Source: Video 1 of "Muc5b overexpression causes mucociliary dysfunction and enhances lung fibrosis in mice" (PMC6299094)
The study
The authors made mice that carry extra copies of the Muc5b gene, driven in different lung regions by an Scgb1a1 or an SFTPC promoter, and compared them with littermates lacking the transgene. Among other tests, they examined mucus and cilia on the airway surface.

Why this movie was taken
It is the control example, from a wild-type (transgene-negative) littermate of the SFTPC-Muc5b line. The trachea was removed from an adult mouse (8–12 weeks), opened to expose the luminal surface and equilibrated for 30 min at 37 °C. It was filmed by micro-optical coherence tomography (µOCT), with the beam scanned along the longitudinal direction. There is no stain or fluorescent marker; grey level is reflected light. Single panel, with no labels, clock or scale bar. Acquisition was 100 frames per second; playback speed and whether all frames were kept are not stated.

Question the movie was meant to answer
In a control trachea, what do the airway surface layers look like, and how do the cilia and mucus particles move?

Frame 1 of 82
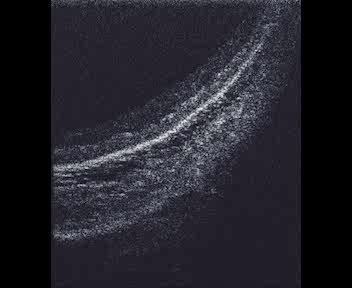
This is the mucociliary surface of a mouse trachea, which clears inhaled particles by joining secretion to ciliary beating. In airways generally, multiciliated cells beat in a thin periciliary liquid and drive the overlying mucus toward the larynx, while secretory cells supply the mucins (mainly Muc5b in healthy mice [PMC5742801]) and ion and water transport sets hydration. Clearance depends on the balance between mucus load and ciliary force. This transgene-negative animal, with its normal Muc5b gene dose, gives the baseline for asking whether extra Muc5b disturbs that balance.

The excised wall keeps a smoothly curved, strongly scattering line, with a thinner, interrupted strand of reflections running parallel on its luminal side. The line probably marks the base of the epithelium (basement membrane and the collagen under it), the dimmer band between line and strand the epithelial cells, and the strand their ciliated border, because ciliary tips scatter more than the liquid around them [PMC3553101]. If that band were only periciliary liquid, about 7 µm deep in pig trachea [PMC3553101], the wall beneath the line, four to five times thicker, would measure only about 30–40 µm, implausibly thin for a trachea. Beyond the strand a faint haze is plausibly surface liquid with mucus, and the rest of the lumen is nearly empty. No thick, dense mucus plaque stands out. Individual cilia are not resolved, so beating and transport must be judged from changes between frames.

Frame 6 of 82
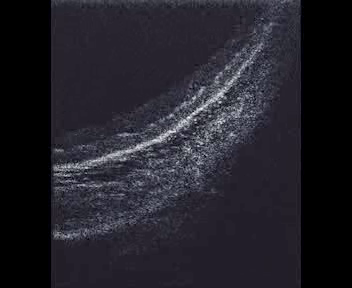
The ciliated border is already active: the interrupted strand luminal to the strongly scattering line changes from frame to frame while the wall stays still. Its patches break into grains and re-form as a thin line parallel to the surface, changing between frames more than twice as strongly, relative to their brightness, as the deep tissue does, with the darker band between strand and line in between. The line and the tissue below hold their position, so drift of the whole trachea cannot explain this.

Beating cilia whose tips move in and out of reflective angles are the likely cause, and they would also stir the liquid and push on mucus above them. If all frames were kept, the interval is about 50 ms, less than one beat at the roughly 9 Hz reported for resting, excised mouse trachea, or even at 17 Hz after stimulation [PMC2654158]. Speckle and compression also flicker, so a beat cannot be counted yet, and no patch can be followed far enough to show directed transport. Motion confined to the strand, with a quieter band beneath it, fits a ciliated border lying on a layer of epithelial cells, with the steady line at their base.

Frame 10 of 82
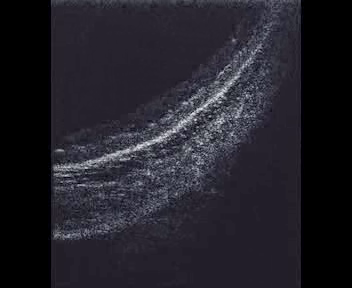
The airway surface layer keeps fluctuating, but over this interval its patches mostly brighten and fade in place rather than travel. The thin strand above the strongly scattering line loses continuity and becomes scattered grains, while a short reflective segment sharpens farther along the surface and a speck brightens near the lumen-facing edge. Both stay at nearly fixed positions along the wall.

Cilia swinging through their stroke would probably produce this, tilting or lifting the material at their tips so its reflection changes without net displacement. Mucus crossing the thin optical section, or speckle, could do the same. The lack of visible drift does not mean clearance has stopped: at the 40–55 µm/s measured in mouse trachea [PMC2654158, PMC8959816], mucus would move only about 2 µm in the roughly 40 ms elapsed if no frames were dropped. The wall and its layering are unchanged.

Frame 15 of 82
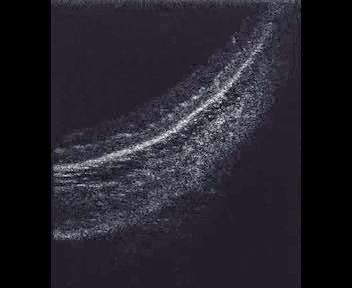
The reflective structures just luminal to the strong line keep changing in place, which fits cilia cycling through their strokes better than mucus being carried past. The scattered grains gather into a more continuous strand, break apart, and partly re-form over this interval, always at about the same distance from the line. The short segment farther along the surface fades, then faintly returns near its original position. If all frames were kept, this took about 50 ms, less than one resting beat in mouse trachea (about 110 ms at 9 Hz [PMC2654158]), so a partial return cannot establish a frequency and cannot be separated from speckle.

The speck at the lumen-facing edge is at its brightest in this interval and stays in place while changing shape, so it may be attached or simply moving too little to detect. A strand that recurs at a fixed height is what ciliary tips at the apical border would give, with the steady line at the base of the epithelium.

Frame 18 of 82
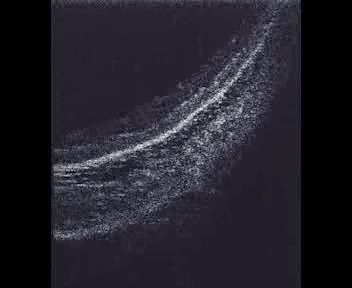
Neighbouring stretches of the airway surface change at different moments, as expected if patches of multiciliated cells are at different points of their stroke. Along the middle of the wall, the strand above the steady line sharpens into a nearly continuous oblique segment, holds for about two frames, then loosens into grains. Only then does the stretch beside it draw out into a longer, thinner strand, just after a short bright segment nearby fades.

Metachronal coordination, in which adjacent cilia beat slightly out of phase, could give this staggering in ciliated epithelia, but one sequence over about 30 ms (if no frames were dropped) shows neither a travelling wave nor its direction, and independent speckle could do the same. The strand stays at its usual height. The lumen-edge speck dims without clearly moving, and faint patches farther out appear without a traceable path, so net mucus transport remains undetermined. The steady line and deeper wall are unchanged.

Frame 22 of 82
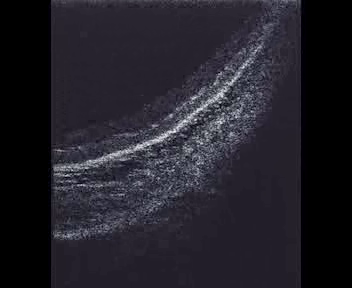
The reflective layer over the epithelium again reorganises at a fixed height, and this time some of its parts last long enough to test for transport. A bright clump in the middle of the strand stays at one position along the wall for about four frames, then fades as the strand beside it draws into a thin, nearly continuous line. A short segment farther along appears as the interval begins and remains in place, while a finer strand sharpens near the end of the imaged wall.

Lasting several frames makes frame-by-frame speckle a weaker explanation for these parts, though video compression can also hold patches still. Ciliary tips, anchored to their cells, would probably behave this way: reflecting at some stroke angles, dimming at others, never moving on.

The speck at the lumen-facing edge now fades almost to nothing after about 15 frames, having stayed at one place along the wall to within roughly 1% of the imaged length. At about 40 µm/s [PMC2654158] a transported particle would have moved about 6 µm in that time if no frames were dropped. Without a scale bar that is close to the limit of detection, so attachment is somewhat favoured but slow mucus is not excluded. The steady line has not shifted.

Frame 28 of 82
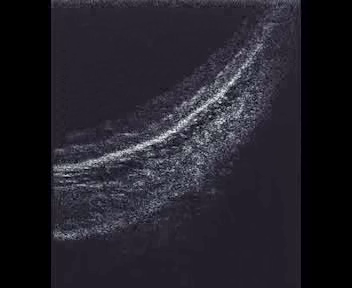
Scatterers above the tracheal epithelium are probably moving while those within the wall are not. Just beneath the strongly scattering line, small bright grains in the tissue keep nearly the same pattern throughout the interval. On the luminal side, the oblique strand loosens into grains, gathers into a nearly continuous line, then loosens again. Because the tissue grains hold their pattern, detector noise or shaking of the trachea is a poorer explanation for the strand's changes than cilia beating at its level.

Counting strokes from brightness still looks unsafe. Where the middle strand meets the next stretch, one bright point dims and returns within two frames, about 20 ms if none were dropped, faster than one beat at typical mouse rates. Several cilia sharing a resolution spot and interfering optically could do this. The point returns to the same place and no luminal particle can be followed, so ciliary activity is better supported than before, but mucus transport remains unmeasured.

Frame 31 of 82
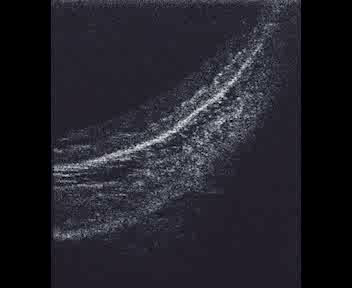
The ciliated surface passes through another disordered phase and recovers. The oblique strand loosens into separate grains over about two frames, then by the end lies as two better-defined segments, at its usual height and in the same places along the wall. Returning to place fits cilia anchored to their cells better than mucus moving past, and about 30 ms, if no frames were dropped, could be part of one beat.

A gap between the segments stays at the same spot throughout. It may lie over non-ciliated cells, since only about 40% of mouse tracheal epithelial cells are ciliated and club cells fill spaces between them [PMC8959816], or mark a boundary between patches beating out of phase.

The final sharpening coincides with a video compression refresh, so it is weak evidence for movement by itself. The refresh is still a useful test, because it redraws the whole picture: the tissue grains come back in the same pattern they had at the start of the movie, while much of the strand's detail is different. The wall is therefore truly still and the ciliated border is not. No directed transport is visible.

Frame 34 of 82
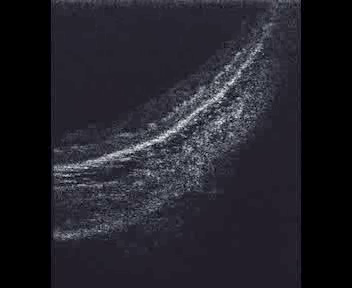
The ciliated surface cycles again, with neighbouring stretches doing different things. The middle stretch of the strand breaks from a clear segment into separate bright points and stays grainy, while the stretch beside it, where the wall curves more steeply, loosens and then re-forms as a thin, nearly continuous line at its usual height. Cilia on neighbouring cells at different stroke phases would probably give this mismatch. It repeats the staggering seen earlier but still shows no wave direction, and speckle could add to it.

The gap between the two stretches persists: grains show faintly in it, but it stays about a fifth dimmer than its neighbours, as it was before the stretches changed. A gap that ignores the phase of the cilia on either side fits a fixed break in the ciliated border, such as intervening non-ciliated cells, better than a boundary between out-of-phase patches, although structure alone cannot show which cells lie there.

Where the wall flattens, a small bright patch appears just luminal to the line and keeps nearly the same position for about three frames. It could be mucus or ciliary tips, but roughly 20 ms (if no frames were dropped) is too short to reveal typical transport.

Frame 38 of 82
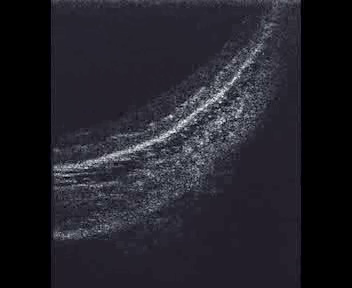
The layer above the steady line behaves as a ciliated border made of fixed stretches, separated by dimmer gaps, that sharpen and blur independently. Where the wall flattens, scattered reflections draw into a thin line over about three frames and reach toward the small bright patch noted earlier. Meanwhile the steeper stretch loses its line and turns grainy, and the middle stretch re-forms, loosens, then sharpens again. Cilia on neighbouring cells at different stroke phases would do this, though no wave direction can be read and speckle may contribute.

The patch dims and brightens but keeps its place along the wall, now for about 60 ms if no frames were dropped. Lying nearly in line with the new strand, it fits anchored ciliary tips somewhat better than a separate mucus particle, although mucus at typical speeds would have moved only a few micrometres. A bright grain that appears beside it in the last two frames also stays put. Net transport is still not visible.

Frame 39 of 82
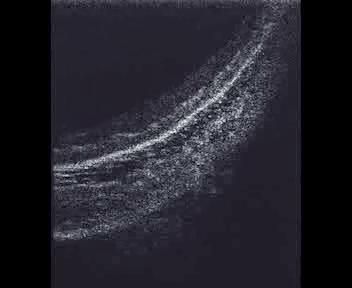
Several ciliated stretches change together within a single frame step, about 10 ms if none were dropped. In the middle of the wall the strand's sharp oblique segment breaks into grains, while the steeper stretch beside it begins to line up into a short, interrupted strand at the usual height. Of the two bright spots where the wall flattens, the one nearer the middle stretch nearly vanishes, and the other dims and broadens.

Mucus carried at tens of micrometres per second would move less than a micrometre in that time, so transport along the section cannot explain the loss. A ciliary tip in its fast stroke could move several micrometres and leave the beam or change its reflection. Speckle remains possible, although a bright grain just beneath the steady line keeps its place. The broadened spot looks slightly shifted along the wall, but one step within this flicker is not transport. Because the spots are so short-lived, their earlier steadiness is weak evidence for anchoring.

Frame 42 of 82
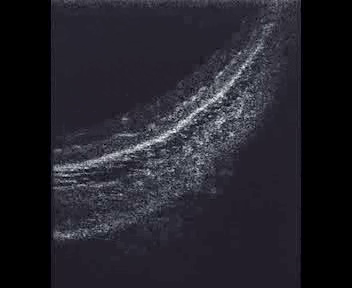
The ciliated border loses one of its reflections and regains it in the same place. Where the wall flattens, the thin segment above the steady line weakens, almost disappears, then returns sharply within about 30 ms if no frames were dropped. Tips of anchored cilia leaving and re-entering a reflective stroke angle would probably do this, whereas passing mucus would have to be replaced by similar material at the same spot. One return gives no beat frequency, and speckle remains possible. The middle and steeper stretches also tighten from grains into short segments over these frames.

Farther into the lumen than this segment, a bright speck appears by the end, preceded one frame earlier by a faint striped patch that is partly compression. Its distance from the strand makes it a better candidate for mucus or a particle than for ciliary tips. It shows no path toward that spot, so it may have entered the thin optical section from the side, and its transport cannot yet be judged.

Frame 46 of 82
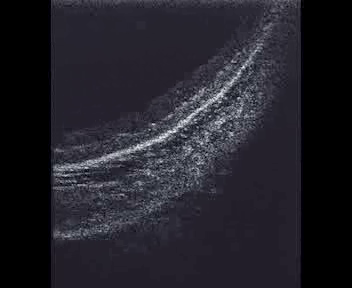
Two kinds of reflection now separate above the epithelium: one that holds its place and others that are gone in a single frame. The lumen-side speck I proposed as mucus is absent one frame later, and another appears briefly farther out over the steeper wall and also vanishes. They lie too far apart to be one piece of mucus moving at typical mouse speeds, and nothing links them. Small particles crossing the thin optical section would fit, but so would isolated speckle, so my mucus reading is now weaker.

Where the flat stretch meets the middle one, a compact bright point sharpens and stays in place for four frames, about 30 ms if none were dropped. It lies at the strand's height, as anchored ciliary tips would, although slow mucus cannot be excluded. Around it, the flat stretch's thin segment fades to a weak line, while the middle strand sharpens and then turns grainy. Neighbouring cilia at different stroke phases remain the likely cause; directed transport is still not visible.

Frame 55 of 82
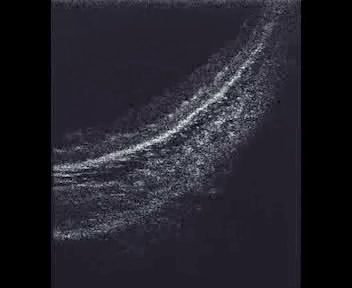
The bright sites of the ciliated border go on flickering independently at fixed positions, as anchored cilia at different points of their stroke probably would. The compact point noted last time is brightest midway through the interval, collapses within one frame (about 10 ms if none were dropped), and is back at the same place over the next few frames. A second spot toward the steeper wall brightens at some moments when the first is strong and at others when it is weak, so reflection is not being passed from one to the other and neither site is the other one moved.

Meanwhile the middle strand draws from grains into a nearly continuous line and breaks up again, the steeper stretch sharpens slightly later, and the flat stretch flashes into a crisp segment and then fades. This order suggests no consistent wave direction. The interval, about 90 ms if no frames were dropped, could hold about one beat at typical mouse rates, but the changes show no rhythm that would allow counting it. The main line keeps its place, and no luminal particle can be tracked, so transport remains unmeasured.

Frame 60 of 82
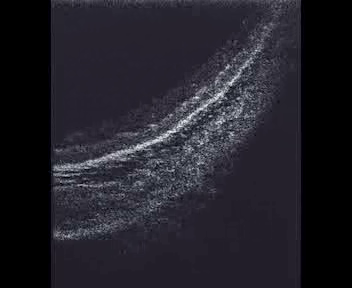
The ciliated border loses its reflections and regains them unevenly, as cilia of neighbouring cells at different stroke phases probably would. The two bright spots on the middle stretch weaken together into a thin row of grains within one frame, so neighbouring sites can change at once as well as separately.

The middle strand then stays grainy before lining up again as an oblique row of short segments, at its usual height. The flat stretch goes from a broken reflection to a crisp line and back to a weak one, sharpest in a single frame. Between these stretches, a compact point appears, fades and brightens again at the same place within about 30 ms, if no frames were dropped. This favours a fixed site, such as anchored ciliary tips, over passing mucus, but it is fast for a whole beat at typical mouse rates, so part of a stroke or speckle could explain it. No transported particle can be followed.

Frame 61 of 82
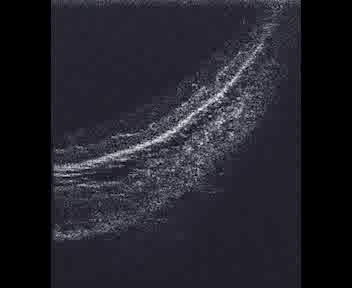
No ciliary event can be timed from this single step, because it falls on a video compression refresh that changes texture everywhere, including in tissue that cannot beat. The middle and steeper strands turn grainier and the compact point beside the flat stretch loses its brightness.

The redrawn picture is more informative about which parts are fixed. The tissue beneath the main line keeps nearly its whole pattern, whereas the strand changes far more, as a living, beating border over a still wall would. The strand keeps its height above the unmoved line, and the break between its middle and steeper stretches remains, still compatible with a break in the ciliated border. The faint haze farther into the lumen changes texture but not average brightness, so weak scatter there, plausibly surface liquid or mucus, is not just left over from earlier frames; its fine detail is unreliable. Transport remains unmeasured.

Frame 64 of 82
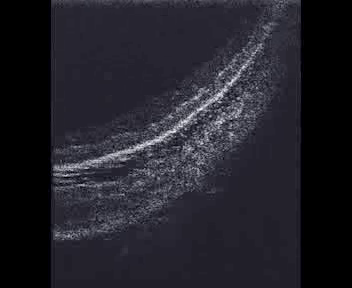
The ciliated border again changes stretch by stretch, as cilia anchored on neighbouring cells would if their strokes were out of step. Over about 30 ms, if no frames were dropped, the flat stretch loses its crisp segment and becomes diffuse. The steeper stretch first blurs, then sharpens into a short segment that keeps its place for two frames, and one frame later the middle strand gathers from grains into an oblique row of short segments. All this happens at the usual height above the unmoved main line.

Several bright grains just beneath that line hold their positions throughout, so movement of the whole trachea is unlikely, although speckle could still contribute. The compact point between the flat and middle stretches brightens and then weakens without travelling, again fitting a fixed reflector better than passing mucus.

Luminal to the middle strand, a faint reflection stays at one place through most of the interval, where a similar one stood in the opening frames; a strand of mucus held at the surface or a tall tuft of cilia could give this. Another speck nearby lasts only one frame. Neither travels, so mucus transport remains unmeasured.

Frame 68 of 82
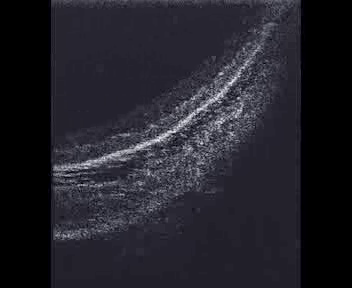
The ciliated border reverses its pattern between neighbouring stretches, as anchored cilia at different stroke phases probably would. At the start the middle strand is an oblique row of segments and the flat stretch is diffuse. The middle strand then loosens, briefly thins into a weak line and ends as grains, while the flat stretch gathers into a crisp segment that lasts two frames. One exchange over about 40 ms, if no frames were dropped, gives no wave direction.

The steeper stretch holds a thin reflection for about four frames, its end nearest the middle strand bending toward the main line, before it breaks up into a bright point and grains. The bend could mark the edge of a ciliated patch; its persistence argues against frame-by-frame speckle, though compression can hold detail. The compact point beside the flat stretch brightens, fades and returns in place within 20 ms, too fast for a typical full beat. No mucus particle can be followed.

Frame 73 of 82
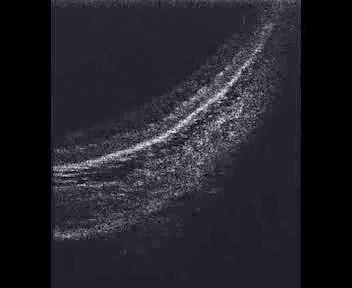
Two stretches of the ciliated border return to earlier states at similar intervals, but this is not enough to read a beat. The steeper stretch changes from the bright point seen last time to a thin reflection bending toward the main line, keeps that form for about three frames, then shows a point again in nearly the same place. The flat stretch loses its segment, rebuilds it over about three frames, and loses it again within one. Both repeats take four to five frames, or 40–50 ms if none were dropped, which would imply roughly 20–25 Hz.

That is well above the 9 Hz reported for resting mouse trachea, though close to the 23 Hz reached after ATP [PMC2654158]. However, each repeat happens once, and neither stretch has shown this spacing consistently earlier in the recording, so coincidence among many cilia beating out of step is at least as likely as a true rhythm. The middle strand meanwhile gathers from grains into an oblique segment and stays, out of step with its neighbours. Mucus transport remains unmeasured.

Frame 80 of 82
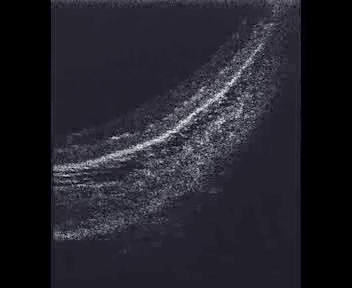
The ciliated border keeps flickering in place without a regular rhythm. The flat stretch builds a crisp segment, holds it for about two frames, loosens, then regains a short bright one within a single frame, too quickly for the four-to-five-frame spacing seen last time. A possible 20–25 Hz stroke is therefore not supported. Many cilia beating out of step within the imaged section could blur any single rhythm, as could speckle.

The middle strand stays drawn out for much of the interval, briefly brightening at its end toward the steeper wall, then both stretches dissolve into grains as the flat stretch sharpens. The compact point between flat and middle stretches dims and brightens without measurable drift over about 60 ms, if no frames were dropped. Anchored ciliary tips fit best, although typical mucus would move only a few micrometres in that time. No particle's transport can be followed.

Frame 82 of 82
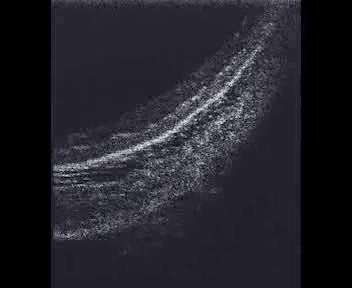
The ciliated border is still active as the movie ends, and once more one stretch loses its reflection and regains it in place. The flat stretch's crisp segment vanishes within one frame and a fainter, more even line returns at the same site and height in the next, while the middle strand tightens from grains into oblique segments. The main line and deep wall keep their pattern through both steps, as closely as at any other time, so the change belongs to the surface: probably ciliary tips leaving and re-entering a reflective angle, or speckle from their motion.

Overall, this control trachea shows a still wall beneath a restless layer of constant height, without an obvious thick mucus plaque. The layer's average pattern of bright stretches and gaps has not slid along the wall between the first and second halves of the movie, as a carried mucus sheet should have. Anchored, beating cilia explain that best, but I could establish neither beat frequency nor wave direction. Less than a second of recording, if no frames were dropped, yielded no particle that travels, so mucus transport remains unmeasured rather than absent.

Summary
The tracheal surface clears particles when multiciliated cells beat in a thin liquid and push mucin-containing mucus toward the larynx. In this control trachea the wall holds still throughout, about 0.8 s if all frames were kept at 100 per second, while a thin layer luminal to its brightest line flickers at constant height. From frame 6 (about 0.05 s) the layer's reflections break into grains and re-form; between adjacent frames they keep much less of their pattern than the tissue below. From frame 18 (0.17 s) neighbouring stretches often change at different moments, and in frames 39–42 (0.38–0.41 s) a reflection is lost and restored in place. A repeat near 20–25 Hz around frame 73 (0.72 s) occurs once and is not supported over the recording. Anchored cilia beating out of step are the likeliest cause, although speckle and compression contribute. One luminal speck stays in place in about frames 6–22 (0.05–0.21 s) and then fades; later ones are brief. No thick mucus plaque appears, and activity continues to frame 82.

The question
Partly. The layers are visible: a nearly empty lumen, a persistent faint haze that may be surface liquid or mucus, an interrupted reflective strand, a dimmer band, a bright continuous line and layered wall (frames 1, 22, 39, 61, 82). The strand is probably the ciliated border, the dimmer band the epithelial cells and the bright line the base of the epithelium. The wall below the line is four to five times thicker than the band, so a band of periciliary liquid alone, about 7 µm deep in pig trachea [PMC3553101], would leave an implausibly thin wall. The movie of the other wild-type line shows the same arrangement, with flicker at a similar height. The periciliary liquid itself is not resolved as a separate layer. Cilia probably beat in place, as the changes in frames 18, 39–42, 55 and 68 suggest, but individual cilia, beat frequency and wave direction are unresolved. Mucus-particle movement is not answered, because no particle is seen to travel.

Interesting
First, the bright sites do not slide along the wall. The strand's average pattern in the first and second halves of the movie matches best with no shift, although mucus carried at 40–55 µm/s [PMC2654158, PMC8959816] would move roughly 16–23 µm between the two. These sites therefore probably mark anchored ciliary tips or the cell surface. I am fairly confident, though with no scale bar drift in micrometres cannot be measured. Longer recordings with tracer beads would separate fixed from transported material.

Second, the border is divided by gaps that stay dimmer than their neighbours in all 82 frames, including the one between the middle and steeper stretches. Only about 40% of mouse tracheal epithelial cells are ciliated, with club cells between them [PMC8959816], so the gaps may lie over non-ciliated cells. A boundary between out-of-phase patches is less likely, because the gaps do not close as the patches change. Confidence is moderate that they are fixed and low for the cell type; staining the same site for acetylated tubulin and secretory-cell markers would test it.

Third, the flicker is faster than a typical beat. Some reflections vanish and return within 20–30 ms (frames 28, 60, 68), the strand's pattern is nearly unrelated after two frames, and no preferred frequency stands out, whereas mouse tracheal cilia beat at about 9 Hz at rest and up to 23 Hz when stimulated [PMC2654158]. Many cilia interfering within one resolution spot, tips crossing a reflective angle twice per stroke, or dropped frames could explain it. Confidence is low; faster imaging, paired with video microscopy and a cilia-arrested control, would decide.

